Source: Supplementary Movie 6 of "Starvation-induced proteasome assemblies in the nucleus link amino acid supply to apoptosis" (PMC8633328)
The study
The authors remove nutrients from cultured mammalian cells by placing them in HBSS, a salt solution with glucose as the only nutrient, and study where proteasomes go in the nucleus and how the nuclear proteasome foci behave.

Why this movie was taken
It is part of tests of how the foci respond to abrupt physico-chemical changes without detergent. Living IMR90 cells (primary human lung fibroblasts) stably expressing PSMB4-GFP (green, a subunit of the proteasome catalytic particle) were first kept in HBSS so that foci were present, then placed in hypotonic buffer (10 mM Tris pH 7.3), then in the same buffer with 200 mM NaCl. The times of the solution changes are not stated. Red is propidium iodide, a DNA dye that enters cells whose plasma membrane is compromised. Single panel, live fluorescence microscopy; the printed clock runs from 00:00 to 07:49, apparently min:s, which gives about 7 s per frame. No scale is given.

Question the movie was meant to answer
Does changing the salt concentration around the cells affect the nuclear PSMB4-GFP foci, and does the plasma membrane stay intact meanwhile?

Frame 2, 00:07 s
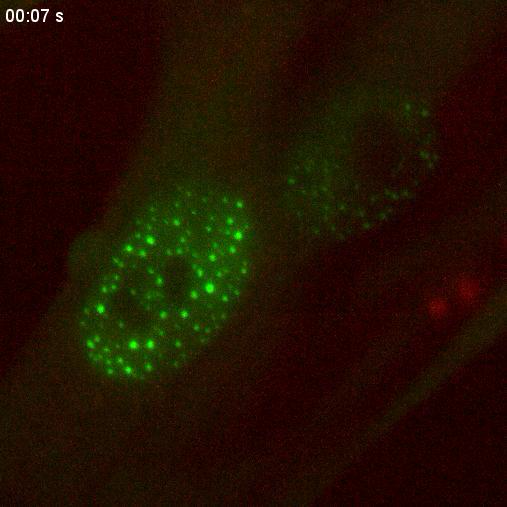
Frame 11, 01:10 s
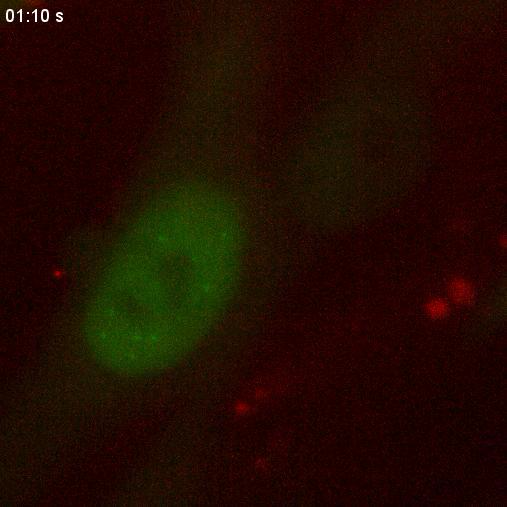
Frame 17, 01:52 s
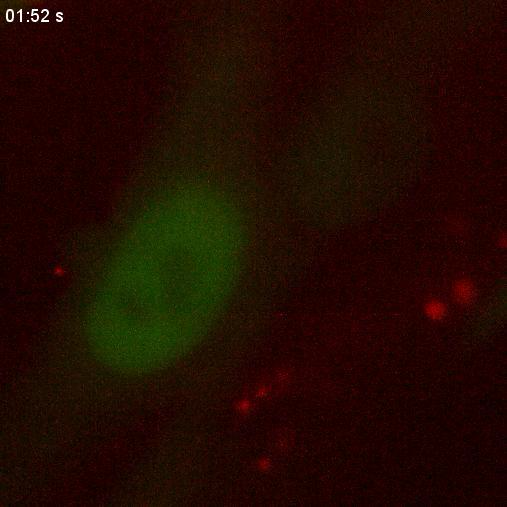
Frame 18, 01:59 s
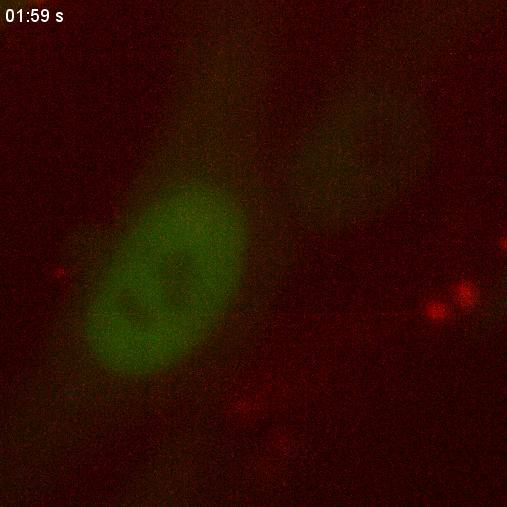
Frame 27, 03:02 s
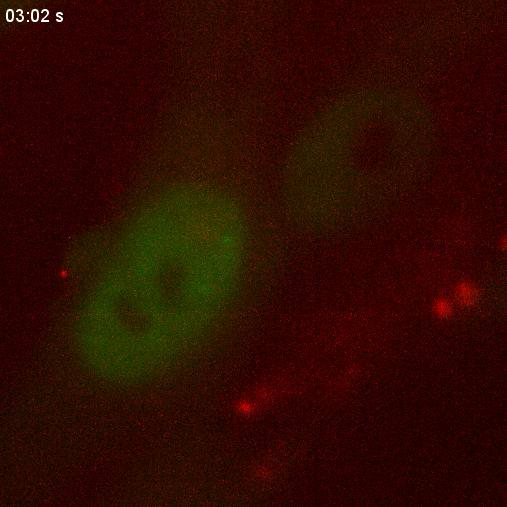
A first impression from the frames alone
Re-formed proteasome foci recover much of the original spatial pattern. In the frames, recognisable groups of PSMB4-GFP foci come back after a phase of about a minute with no clear focus. These include the side-by-side pair near the lower pole, the large focus beside the upper nucleolus, the one at the lateral margin, those flanking the lower nucleolus and two along the bulge-facing side. The earlier notes counted 8 of the first 14 returning foci near one of the 20 brightest at 00:07, against about 3 expected by chance. Condensates that nucleate at random from a well-mixed pool should lose their positions. Inference: fixed sites such as chromatin gaps or bound ubiquitinated substrates, or remnants below detection, may keep a memory. Limited free volume between chromatin domains is the main alternative.

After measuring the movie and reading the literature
Largest proteasome droplets reappear where they dissolved
In one starved cell, nine of the ten brightest proteasome droplets that vanished without salt came back in nearly the same places when salt returned, which the authors already stated in words; small droplets did so only weakly.

What decides the mechanism cannot be tested here: there is no DNA or ubiquitin channel, one optical plane, and one dissolve/re-form cycle. The second nucleus in the movie gives only borderline recurrence. The claim kept is therefore about one nucleus.

In nutrient-starved fibroblasts proteasomes gather in nuclear droplets. The cell is put in salt-free buffer, the droplets vanish, and salt is restored. The first reader noticed that recognisable groups return. That is right. Spot signal in the bright nucleus falls to noise by frame 15 and returns at frames 27-28, leaving about 80 s without clear foci. After aligning the nucleus by outline and nucleoli only, 10 of the first 14 returning foci lie within 6 px of one of the 20 brightest original foci; chance gives 1.5-2.5 and at most about 6. A freer refitting test was less decisive for the top 14 (p about 0.10).

Loss of focus does not explain the gap: nucleoli in frames 22-24 are as distinct as in frame 2 while foci are absent. A stack of eight persistent sites shows no remaining GFP in frames 15-17, with a limit near 5%, softened by poorer focus there; signal re-emerges at frames 21-26.

The recurrence is uneven. Nine of the ten brightest original foci have an early returner in place, and nine have one of the ten brightest re-formed foci there. Early returners match 4 of 30 at ranks 11-40 and 1 of 35 below. Against every focus at frame 50, ranks 11-40 recur above chance (18/30) and fainter ones do not clearly (16/35); by frame 68 the gradient is marginal (p 0.07). Undisturbed foci keep their places at nearly all ranks, so wandering is not the cause, but a shifted focal plane after swelling could be.

What holds the place is untested: a residual scaffold lacking visible PSMB4-GFP, or stable chromatin-poor pockets, would both work. The authors show foci in low-density chromatin in other cells.

The finding is not new. The paper says dissipation 'is followed by quick recovery in the original locations', citing this movie, and Fig. 6d shows this nucleus, with NaCl at 120 s. I found no chance test or size dependence; Supplementary Fig. 6h could not be opened. Preferred nucleation sites are published for plant photobodies. What remains is a quantitative confirmation and a caution: in this cell 'original locations' holds for the largest droplets and only weakly for the rest.

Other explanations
1. Chance plus limited free volume: nulls in the permitted nucleoplasm reach about 6 of 14 against 10. About 3% for the brightest ten; not excluded for ranks 41-75. No DNA channel, so finer chromatin confinement is not excluded and is part of the best explanation. 
2. Foci only went out of focus: debris blurs at frames 18-26, but nucleolar contrast in frames 22-24 (0.72-0.74) equals frame 2 (0.74) with foci absent, and foci fade gradually. In frames 15-17 nucleolar contrast is poorer (0.85-0.86), so the 5% limit is softer than it looks. About 5%. 
3. Sub-visible GFP cores persist: limited, not excluded; one maximum-filter measure gave a small excess at frames 18-20 that the stack did not (z 0.9). 
4. The brightness gradient is an optical-plane effect after swelling: single plane, cannot be tested; about 35-40% as its main cause. Ordinary mobility is unlikely: undisturbed foci keep place at all ranks (0.90-1.0 from frame 50 to 68; 0.82-0.96 over about 6 min in Movie 1). 
5. Registration fitted to the answer: outline registration used no foci, and the nulls in a check had the same search freedom (score 25.6, null max 18.4).

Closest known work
PMC8633328 (opened; source): states the same result from the same movie; left over is a chance test and the brightness dependence in one nucleus. 
PMC11058242 (passages read): plant photobodies form at preferred subnuclear seeding sites; same idea of fixed sites, different protein and organism, positions compared across nuclei rather than one nucleus through a dissolve/re-form cycle. 
PMC8467775 (passages read): nuclear proteasome foci under hyperosmotic stress disperse in isotonic medium; re-formation in place not mentioned in the passages read. 
PMC12254321 (opened by word search; no match for memory, same location/position, reform, cycles): chromatin heterogeneity and nuclear condensates. 
PMC8613291 (abstract only, not opened): simulated chromatin network keeps nucleoli from coalescing.

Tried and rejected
Image correlation across the foci-free frames (0.17-0.5) suggested hidden persistence, but nucleolar edges may contribute; the site stack shows none at frames 15-17. A first reading that the second nucleus has no memory (a mask that missed part of it) was withdrawn: wider mask 0.253 against null max 0.248 for frame 1, but 0.144 against 0.138 mean for frame 2; spot matching 19.0 against null max 16.3 for frame 1 and 16.6 against 15.7 for frame 2. So borderline, not graded by brightness. 'Below rank 10 at chance' (ranks 15+ p about 0.13, ranks 15-40 p about 0.53) was softened after checks found partial recurrence for ranks 11-40. An early script gave no output and was rerun. Frame 1 is displayed differently, so frame 2 was the main reference. Neighbouring shifts are not independent, so p values are approximate.

